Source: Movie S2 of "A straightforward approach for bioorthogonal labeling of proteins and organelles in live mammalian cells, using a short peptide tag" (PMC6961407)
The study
The authors designed a 14-residue N-terminal tag (GCE-tag: HA epitope, GGSG linker, then a non-canonical amino acid, BCN-Lys, inserted at an amber stop codon by genetic code expansion). A tetrazine-conjugated dye reacts with BCN-Lys. They test the tag on markers of different organelles in live mammalian cells.

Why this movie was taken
It is one of a set of live recordings of tagged markers, here the plasma membrane marker GFP-CAAX. COS7 cells expressing GCE-tag-GFP-CAAX were labeled with SiR-Tet (silicon-rhodamine-tetrazine), then kept in serum-free DMEM for 6 h. Left: 640 nm channel (SiR dye), grey. Middle: 488 nm channel (GFP on the same protein), grey. Right: overlay, SiR red, GFP green. Spinning-disk confocal, maximum projection of 3 z-slices of a representative cell. The caption gives 5.5 s intervals; the printed clock runs from 0 to 4 min 19 s over 50 frames (about 5.3 s each). Scale bar 10 µm.

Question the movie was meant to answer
What do the dye and GFP signals look like in a live cell, how do they compare, and how do the labeled structures behave over time?

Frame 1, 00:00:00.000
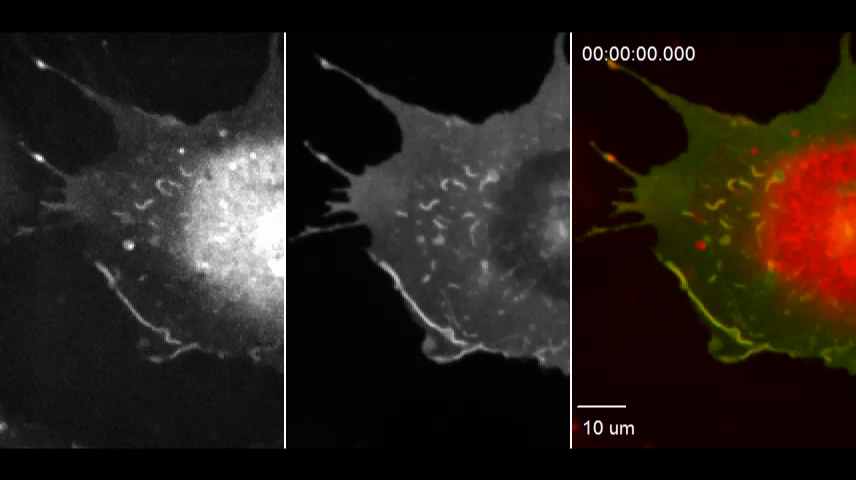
The cell is a COS7 fibroblast-like cell carrying one protein that can be read in two ways. GFP-CAAX is lipid-modified at its C-terminal CAAX motif, which anchors it to the cytosolic face of the plasma membrane. At its N-terminus, BCN-Lys, inserted at the amber codon, binds the membrane-permeant SiR-Tet. GFP therefore reports the protein, while SiR reports the protein plus any dye retained elsewhere. The movie tests whether the two agree while the membrane moves.

At the start, the cell is spread, with thin processes reaching outward and a long, bright, folded margin along one side. Both signals mark these processes, this edge and many short curved segments over the cell body. The edge is probably bright because folded membrane stacks more label in the projection. The segments may be dorsal ruffles or membrane tubules; one frame cannot decide.

The signals disagree deeper in the cell. SiR is strongest in the central region, where GFP is mostly dim apart from a bright patch. The dimness could mean only that the cell thickens there and lifts its upper membrane out of the imaged slices, but the extra SiR still needs a source other than surface GFP-CAAX. Retained dye or BCN-Lys-charged tRNA are candidates: in other cells, dye-reactive background collects in the nucleus, where the usual tRNA synthetase and tRNA accumulate (PMC5215487), although no nuclear outline shows here. Several round SiR-rich puncta with little GFP may be endosomes or lysosomes, where dye can persist after GFP is quenched or degraded. Motion will help test these readings.

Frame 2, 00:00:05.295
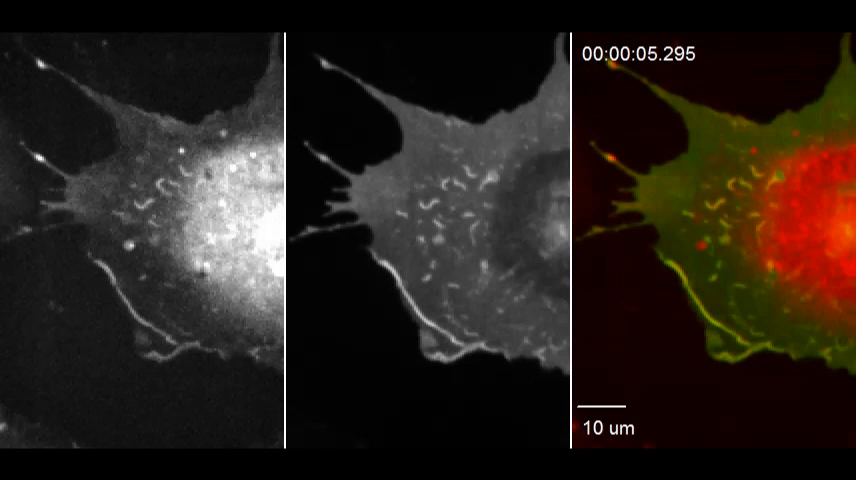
The folded margin is the most active part of the cell, reshaping within about 5 s while most of the cell body holds still. Its kinked lower stretch has smoothed into a continuous curve, the small side fold near its upper end is no longer distinct, and a thin extension now reaches past that end. The small lobe beside the lower margin has also changed from rounded to more angular. This speed suits a membrane ruffle, probably bent and pushed by actin assembling beneath it, though actin is not labelled here. SiR and GFP show the same new outline, supporting the reading that both dye and GFP are on the same membrane-anchored protein here.

The larger curved segments keep nearly the same shape and place, so they are less dynamic than the margin; this does not yet separate dorsal folds from tubules. The prominent SiR-rich puncta barely move, leaving their endosomal or lysosomal identity untested.

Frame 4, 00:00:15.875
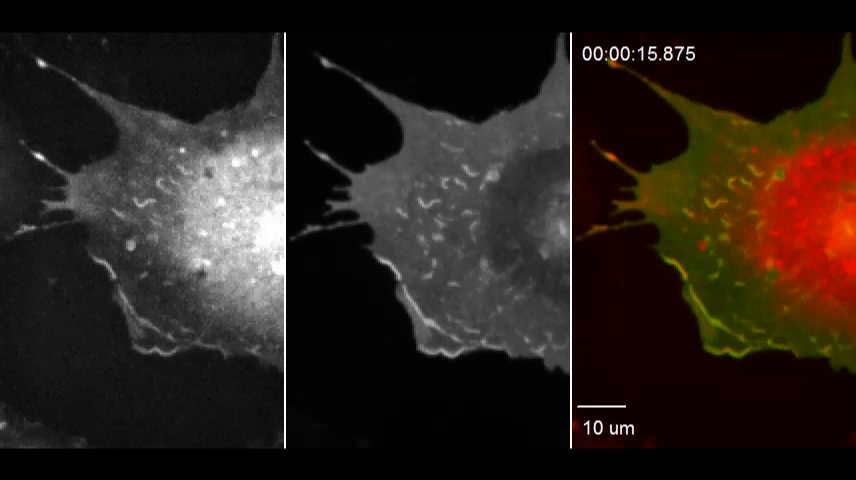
The ruffling margin is unfolding. A thin sheet of membrane now lies outside the bright ridge that formed the cell's edge about 10 s ago, joining the small lobe below to the edge above. By 10.6 s the ridge had broken near its upper third, and by 15.9 s its lower part had separated from the new outline by a micrometre or two. Actin-driven protrusion could do this, but so fast a change also suits a raised fold tipping back and spreading flat. SiR and GFP outline the same new shape.

The curved segments keep their places, with only slight bends. The SiR-rich puncta also stay put, so neither identity is settled.

Beside the central region, a round GFP-rich spot persists where SiR is dark. It may be a vacuole or macropinosome with GFP-CAAX on its membrane, displacing the surrounding dye. That would fit the central SiR being partly a diffuse intracellular pool rather than membrane protein.

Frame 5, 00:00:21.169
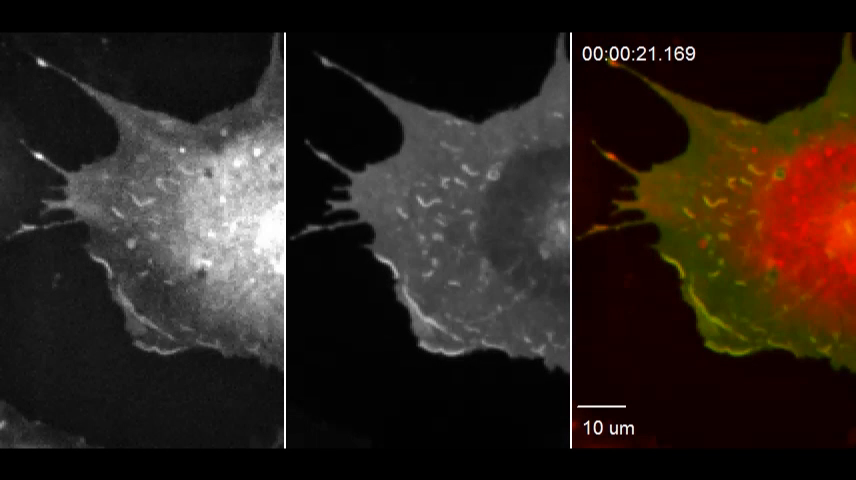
The unfolded margin is now settling rather than advancing quickly. The bright inner ridge keeps its place, and its gap near the upper third is still open. The thin sheet outside it widens only slightly, by well under a micrometre, and its outer edge looks a little more scalloped. A fast change followed by near-arrest fits a fold that tipped over and spread better than steady actin-driven protrusion, though a pause in protrusion would look the same. Dye and GFP still trace the same edge.

The round GFP spot beside the central region now resolves as a ring around a dim centre, matching the hole in the SiR signal. This strengthens the reading of a fluid-filled vacuole or macropinosome bounded by GFP-CAAX membrane, with the surrounding dye pool excluded from its lumen. A small focus shift may have made the ring clearer, so it need not have formed just now.

The curved segments and SiR-rich puncta remain in place.

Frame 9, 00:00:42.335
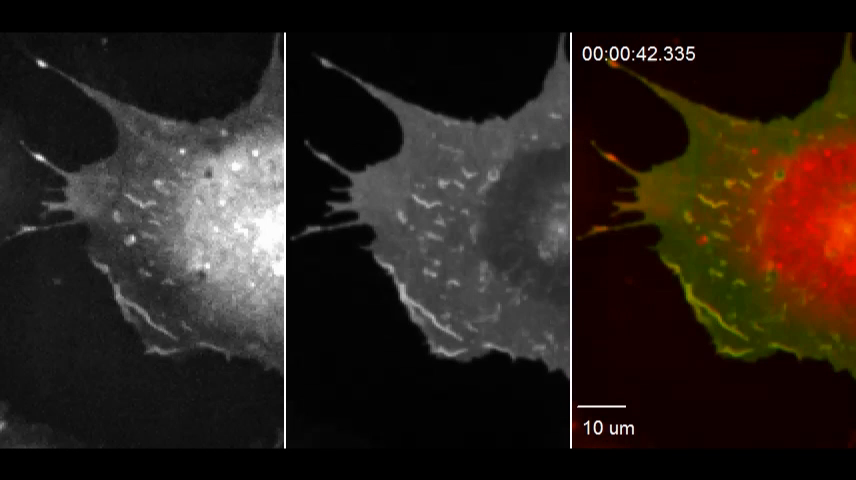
The ruffling margin is remodelling unevenly. The lower inner ridge stays in place and straightens into a sharp line, while the upper part of the folded edge thins and dims as if flattening. The middle of the sheet outside the ridge creeps out by about half a micrometre until 37 s and then draws back, while its lower corner becomes angular and retreats about 2 µm in 16 s. Such an out-and-back movement favours a spreading or refolding ruffle over sustained protrusion. The concave margin between the two upper processes also fills in slightly, with small bumps.

Some curved segments now remodel over tens of seconds. One short segment near the thin processes rounds into a small loop in both signals, and its V-shaped neighbour opens. Bending and looping suit dorsal folds or a small macropinocytic cup, but tubules remain possible. A slight focus shift may explain why many segments look crisper.

One large SiR-rich punctum changes from an even disc to a rim with an off-centre bright spot by 31.7 s, then keeps it. This suits an endosome or lysosome with uneven contents, or a smaller vesicle docked on it.

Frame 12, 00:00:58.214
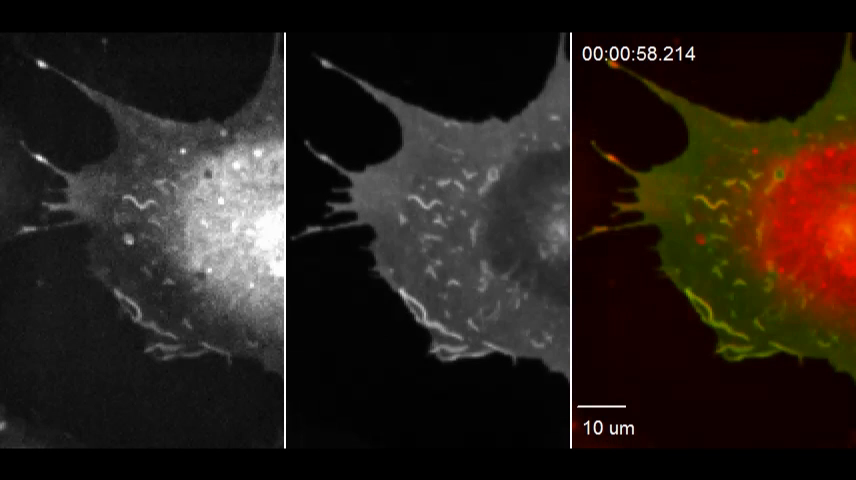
The ruffling margin is refolding while the upper part of its bright fold collapses. By 58 s that stretch has faded to a plain edge in both signals, as expected when stacked membrane flattens. Lower down, the inner ridge bends and a second line separates from it, opening a narrow loop from about 48 s that then rounds. Below it, the lower margin splits into several stacked folds. The loop could be the rim of a macropinocytic cup or two ruffles meeting; it has not closed off into a vesicle here.

The small loop near the thin processes has lost its ring shape, leaving a short angular segment, so it was probably a transient fold or failed cup. Its zigzag neighbour relaxes into a smooth wave while staying anchored in place, which suits a flexible dorsal fold, though a tubule could also bend.

The GFP-bounded vacuole and its SiR hole persist. The large SiR-rich punctum stays put while its bright spot shifts position within it, favouring mobile contents or a moving docked vesicle.

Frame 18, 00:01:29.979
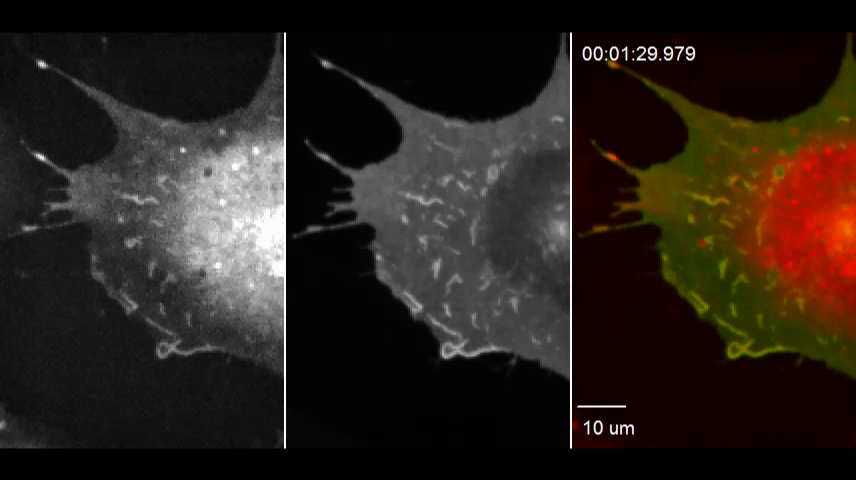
The ruffling margin is curling its lower folds into a closed outline. The stacked folds first join into a hairpin, which bends into an S by about 1 min 14 s. By 1 min 30 s its end has met the neighbouring fold, making a ring 3-4 µm across in both signals. A curled ruffle or a macropinocytic cup would look like this. The ring is still attached to the edge, so uptake is not shown.

The earlier loop higher on the margin collapses into a short, narrow fold, so it was probably another transient ruffle. The edge toward the thin processes, previously plain, brightens and roughens in the last 10 s, so folding is spreading to a new stretch.

The zigzag segment flattens, which favours a pliable dorsal fold. From about 1 min 14 s the large SiR-rich punctum gains a side projection, perhaps a tubule, docked vesicle or overlying fold.

An SiR-positive, GFP-negative body appears briefly outside the cell and then disappears. It is probably drifting debris, a reminder that SiR alone does not identify GFP-CAAX.

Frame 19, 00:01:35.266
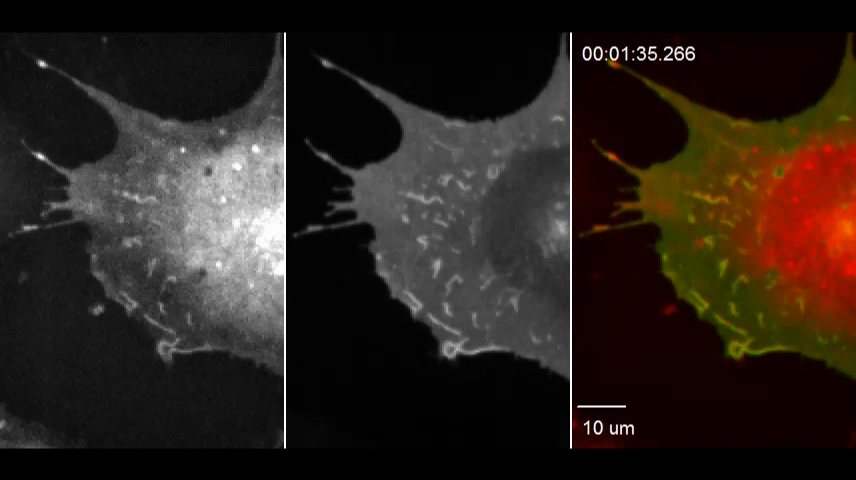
The ring at the ruffling margin is tightening. Over about 5 s its opening narrows and its outline becomes smaller and thicker in both signals, while the fold leading away from it straightens and the neighbouring fold now joins it through a sharp kink. A contracting macropinocytic cup would do this, but so would a curled ruffle winding up or tilting. The ring is still attached to the edge, so closure and uptake are not shown.

A short SiR projection below the ring has little matching GFP. It may be a new membrane projection caught in only one channel, because it emerged between the two exposures. Debris touching the cell is the alternative, since another SiR-positive, GFP-negative body has just appeared outside the margin, with no visible link to the cell.

Deeper in the cell, the GFP-bounded vacuole and its SiR hole persist. A second, smaller SiR hole nearer the lower margin also coincides with local GFP signal, so the cell may hold more than one such compartment. Most curved segments stay anchored, as expected of folds slower than the margin.

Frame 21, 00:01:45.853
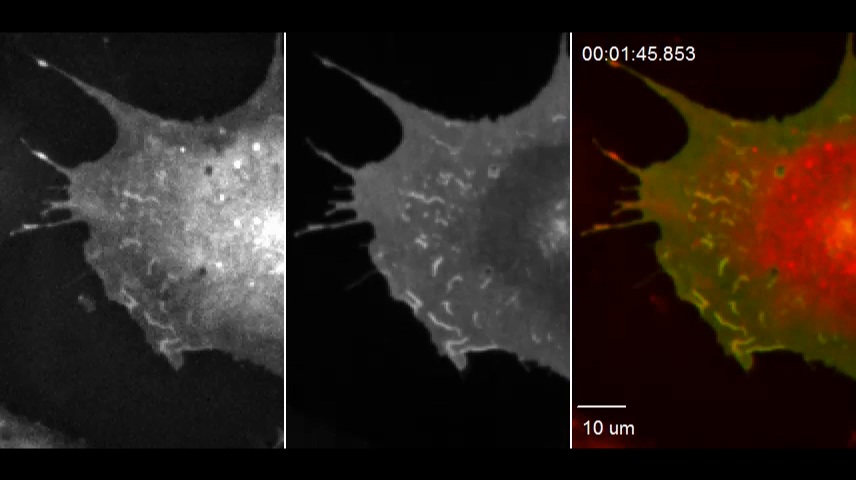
The ring at the ruffling margin opens out instead of closing, so the tightening seen earlier ended in an unfolded ruffle or failed cup, with no uptake shown. By 1 min 40.6 s the ring has become a bent fold with a pointed lobe beneath it. Over the next 5 s the lobe broadens into a flat sheet extending about 3 µm beyond the fold. Curled membrane tipping outward and flattening would explain this speed, though actin-driven protrusion may contribute. Both signals now fill the lobe, so the SiR projection seen below the ring 10 s ago was probably its first part, not debris.

A faint thin fibre, which had reached out from the margin nearer the processes between about 1 min and 1 min 30 s, is visible there again at a new angle, clearest in GFP. It could be a filopodium or retraction fibre swinging through the focal slices. The nearby SiR-only body drifts away and fades, as loose debris would.

The second SiR hole now has a dim centre in GFP too, strengthening its reading as a vacuole. Most curved segments remain anchored.

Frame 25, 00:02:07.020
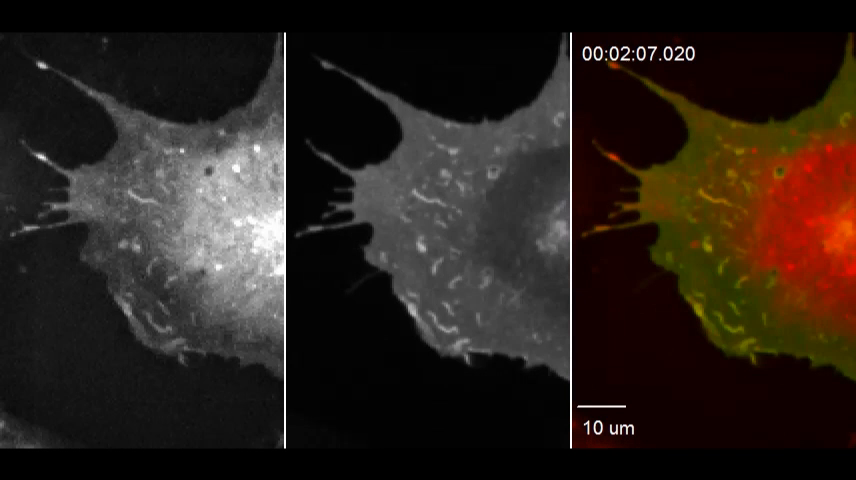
The lower margin is spreading as a flat sheet while the lobe that had tipped outward withdraws. The lobe narrows to a spike by about 2 min 2 s and is a short stub at 2 min 7 s. Beside it, membrane fills in over the same 20 s, leaving the long curved fold 2-3 µm inside a smoother edge. This advance builds over several frames, so actin-driven protrusion is now a stronger candidate alongside unfolding. The hairpin fold higher up flattens into a bright rim, and the edge near the processes bulges outward.

Deeper in, an arched SiR shape resolves into two compact bodies by 1 min 56 s. The SiR-rich one, with little GFP, lies within about a micrometre of where the large SiR-rich punctum stood before it blurred, so it is probably that punctum returning to focus and not a new arrival. The other carries both signals and had been a bright wedge in GFP; it could be a collapsed fold or a newly internalised vesicle, and scission is not resolved.

Both vacuoles keep their places; the second one's SiR hole only softens a little as the dye haze around it fades. The zigzag segment smooths again, as a pliable fold would.

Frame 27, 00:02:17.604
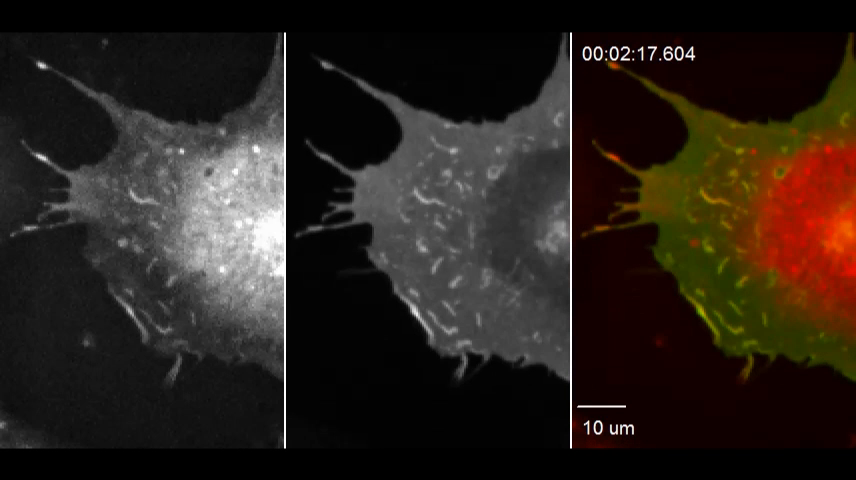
The lower margin throws out a long projection where the previous lobe had shrunk to a stub. It reaches about 6 µm by 2 min 12 s, then swings sideways with little further lengthening. The burst and swing suit a narrow membrane flap tipping into the focal slices, although actin could also extend it; the earlier "withdrawal" may therefore have been partly tilting out of view. Both signals fill it, so it is cell membrane, unlike the SiR-only body that reappears outside the cell. A second, thinner projection appears beside it.

Next to these, the recently smoothed edge sharpens into a straight bright ridge as its lower corner dims and pulls in slightly, so spreading has given way to refolding. The thin fibre nearer the processes also pivots, as expected of a filopodium or retraction fibre with a free end.

Deeper in, many curved segments look crisper in GFP while the SiR haze spreading from the cell centre shrinks. A focus shift explains both: the focal slices have probably moved toward the thin part of the cell, where these segments lie, which does not by itself tell upper from lower membrane. The large SiR-rich punctum brightens with the same shift, while the body beside it loosens and dims. The first vacuole persists with a softer SiR hole; the second hole is now faint.

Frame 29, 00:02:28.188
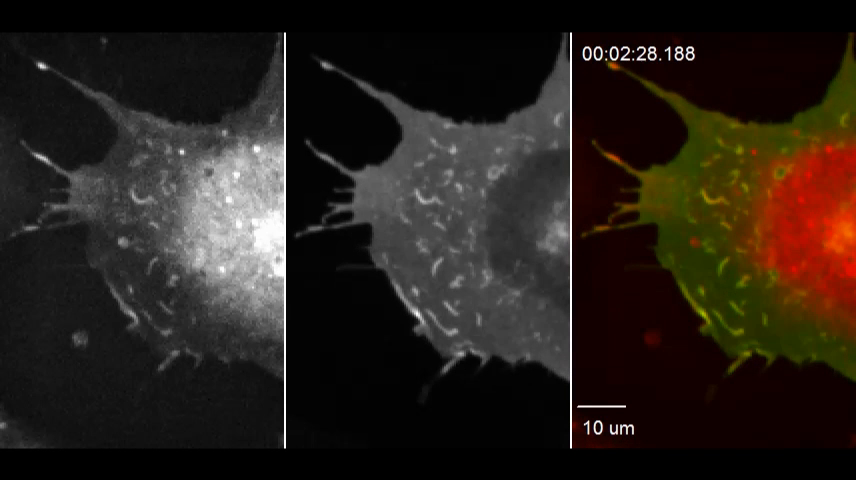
The lower margin lengthens its long projection, but the sideways swing has nearly ended. The projection turns to roughly 40° from its first outward direction by 2 min 23 s and changes angle little afterwards, while in GFP it stretches to about 12 µm. Its outer part is faint and almost separated from the bright base, probably because a thin flap or filament tilts partly out of the focal slices, so the apparent growth need not all be new extension. The thinner projection beside it leans the same way, so both may be loose folds swept together; fluid motion or shared actin could do this.

Near them, the ridge stays straight until about 2 min 23 s, then within 5 s its lower end kinks and pushes out a small lobe in both signals. The ridge was therefore only a brief pause in ruffling. The thin fibre near the processes now also shows faintly in SiR, supporting its reading as labelled cell membrane.

The zigzag segment curls into a crescent without leaving its place, again like a pliable fold. The large SiR-rich punctum is a bright disc again, and the body beside it opens into a loose curve, which suits a loosening fold better than a sealed vesicle. The first vacuole persists.

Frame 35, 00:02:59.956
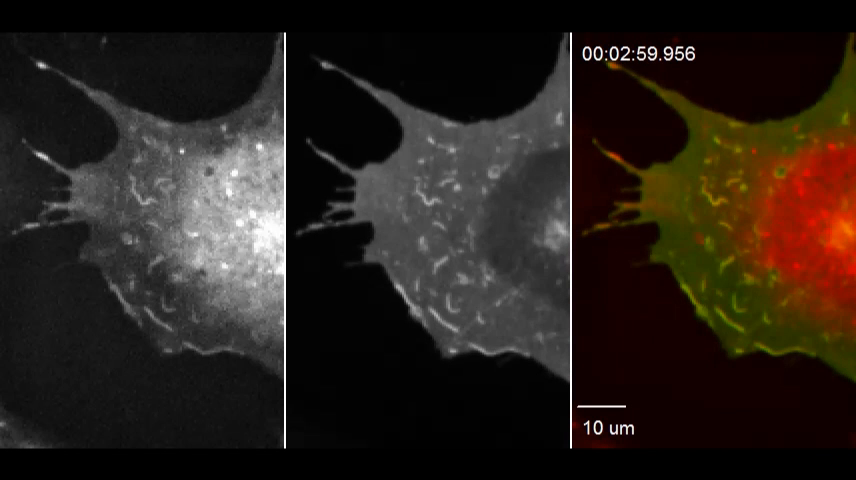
The lower margin changes from throwing out flaps to holding a smoother, folded rim. The long projection thins by 2 min 33 s, still about 12 µm long in GFP and angled slightly more straight out, then disappears within one 5 s interval, leaving a continuous bright ridge along the edge in both signals. That abrupt loss suits a flap folding back or tilting out of the focal slices better than gradual retraction. The adjoining ridge loses its kinked lobe, straightens by about 2 min 44 s, then becomes wavy again.

Nearer the processes, a small sheet pushes out at the base of the thin fibre, and the free part of the fibre shortens. Membrane probably advances along it, as lamellipodia often do along filopodia or retraction fibres. The concave margin between the upper processes loses its small bumps, so ruffling there has subsided.

The crescent reopens into a zigzag at the same place, which again suits a pliable, anchored fold. The large SiR-rich punctum dims and becomes uneven from about 2 min 54 s; altered contents or a focus shift could explain this. The first vacuole persists.

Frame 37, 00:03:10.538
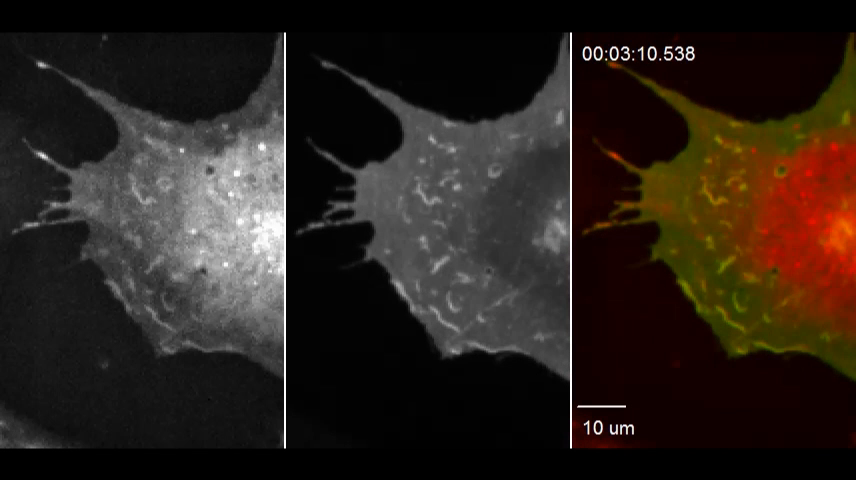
The cell's lower margin is quieter now, with folds rearranging in place and no large flaps thrown out. The wavy rim along the lower edge smooths slightly, and the inner fold stretches toward the lower corner. From that corner a thin, straight line, already traceable in GFP at 3 min, runs obliquely into the cell and becomes clearer; it is faint in SiR. It may be a crease along an actin bundle or a long tubule. The thin fibre nearer the processes pivots again as its base narrows to a point.

The second vacuole's hole is visible again, dark in both signals by 3 min 10 s, so its earlier loss was probably a move out of the focal slices, not collapse. The first vacuole's GFP rim is also clearer, and the central GFP-dim region has a softer border, so a focus shift probably contributes. The same shift could explain why the large SiR-rich punctum fades to an irregular streak, as it did at the same point of a similar shift about 85 s earlier.

Beside the anchored zigzag, a broken loop looks like a closed small ring in SiR by 3 min 5 s, but GFP shows only an arch with a spot beside its end. It is therefore a cup-like fold or tubule loop of uncertain closure, with no uptake shown.

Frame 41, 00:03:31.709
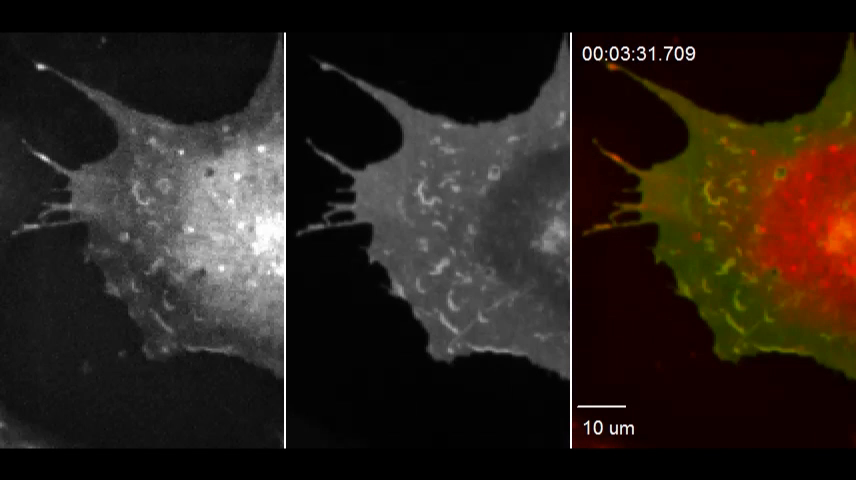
The cell's lower margin has resumed ruffling, with its smooth rim breaking into small separate lobes. The lower half of the rim fades first, by 3 min 16 s. By 3 min 21 s the upper half has condensed into a pointed tab, and the edge below it is scalloped in both signals. The lower corner then broadens from a point into a blunt lobe, advancing only 1-2 µm. Flattening of the stacked fold explains the lost brightness; local actin-driven protrusion may add the lobes. The ridge along the bottom edge holds, so remodelling is local. The thin fibre nearer the processes shrinks to a stub and is no longer visible, either withdrawn or out of focus.

The SiR-rich streak rounds into a compact disc, still with little GFP. This is probably the large punctum returning to focus: its fading and return repeat a cycle of about 80 s in which the SiR haze over the whole cell swells and shrinks, so a real change of shape is not needed. A stationary endosome or lysosome fits.

The zigzag curls into a hook in place. The second vacuole gains a faint GFP rim as its SiR hole softens, supporting a membrane-bounded compartment.

